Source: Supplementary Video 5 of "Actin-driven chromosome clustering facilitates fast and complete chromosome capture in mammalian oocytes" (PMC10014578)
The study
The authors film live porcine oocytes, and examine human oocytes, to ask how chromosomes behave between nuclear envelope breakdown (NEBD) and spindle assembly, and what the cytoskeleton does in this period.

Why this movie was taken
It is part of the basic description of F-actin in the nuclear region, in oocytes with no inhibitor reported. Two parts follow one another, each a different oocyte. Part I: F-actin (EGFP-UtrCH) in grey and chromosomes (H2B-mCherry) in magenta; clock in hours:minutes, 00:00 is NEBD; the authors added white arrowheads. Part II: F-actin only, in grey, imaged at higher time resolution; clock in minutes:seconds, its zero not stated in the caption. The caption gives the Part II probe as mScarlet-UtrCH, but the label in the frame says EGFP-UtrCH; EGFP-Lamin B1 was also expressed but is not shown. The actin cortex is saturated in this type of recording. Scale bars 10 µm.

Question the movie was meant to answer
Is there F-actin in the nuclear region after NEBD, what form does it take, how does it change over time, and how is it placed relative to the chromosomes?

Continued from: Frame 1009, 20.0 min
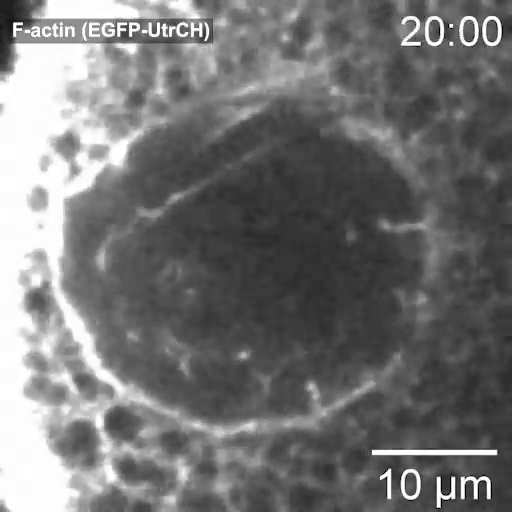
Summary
After NEBD, pig oocytes build dynamic F-actin in the nuclear region; in the first oocyte this accompanies chromosome gathering. At 00:00 (h:min), UtrCH marks F-actin at the nuclear boundary but no resolvable filaments inside, and the bivalents lie scattered over about 31 µm in this plane. Puncta and thin bundles appear by 00:05, and longer bundles contact chromosomes by 00:10. The visible bivalents form two groups spanning about 14 µm by 00:15, one mass by 00:20 and a rounded mass about 9 µm across by 00:30, with actin bundles and loops around it. Meanwhile the region narrows from about 37 to 23 µm by 00:25.

The second oocyte, filmed for 20 min (min:s clock), moves its cables inward. On the cortical side they drift from near the border toward the middle at about 2 to 3 µm/min until 06:00 and 1.5 to 2 µm/min until 16:00, linking, bending and breaking within tens of seconds as they go. From about 05:00 they stop at the edge of a dim, cable-free zone that widens to about 15 µm, the inward drift ends, and the cable length in this plane falls by more than half. Such a network could carry bivalents to the centre and then surround them. What moves the cables is not shown; in starfish oocytes, nuclear actin contracts by filament disassembly, with no evidence for myosin (PMC5788506).

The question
Yes: F-actin is present in the nuclear region after NEBD, as puncta, curved or straight bundles up to about 20 µm long, branched-looking chains and loops. Part I answers presence and placement: 00:05 shows puncta near bivalents and a filament in chromosome-free space, 00:10–00:20 bundles between and along chromosome groups, and 00:25–00:35 bundles around the mass, some reaching toward the boundary. Part II answers dynamics: cables are rearranged between one 10 s step and the next, move centripetally for 16 min, and then frame a cable-free centre. Placement is answered only partly, because these are single planes and Part II lacks chromosomes. Whether cables drive clustering is not tested here, without inhibition. A companion movie of the paper shows actin cables touching kinetochores, also in nocodazole, and its title states that they move together.

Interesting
First, cables move inward from several sides and halt around a growing cable-free zone. The movement and the zone are clear, since the border and droplets do not move with the cables and the border spike stays bright. The content of the zone is a guess: gathered chromosomes, a microtubule structure, or cables lost from this plane. Imaging chromosomes and microtubules with UtrCH at this speed, in three dimensions, would decide.

Second, the first oocyte's region narrows markedly within 25 min, while the second's cross-section falls only about 11% in 20 min despite vigorous cable movement. Internal cable movement may therefore not be what shrinks the boundary. In a companion movie, the lamin-marked nucleus also shrinks in nocodazole and cytochalasin D, which fits. Confidence is moderate, because stage and plane differ. Aligning several oocytes to NEBD and measuring volume with actin inhibited would help.

Third, a border spike of about 3–4 µm remains recognisable throughout Part II while internal cables turn over, although it lengthens, pairs and becomes single again. It may be a stabilised anchor or nucleation site. I am fairly sure it persists, but unsure of its role. Volumetric imaging with formin or Arp2/3 markers and photobleaching would test whether it is one stable bundle or constantly renewed.

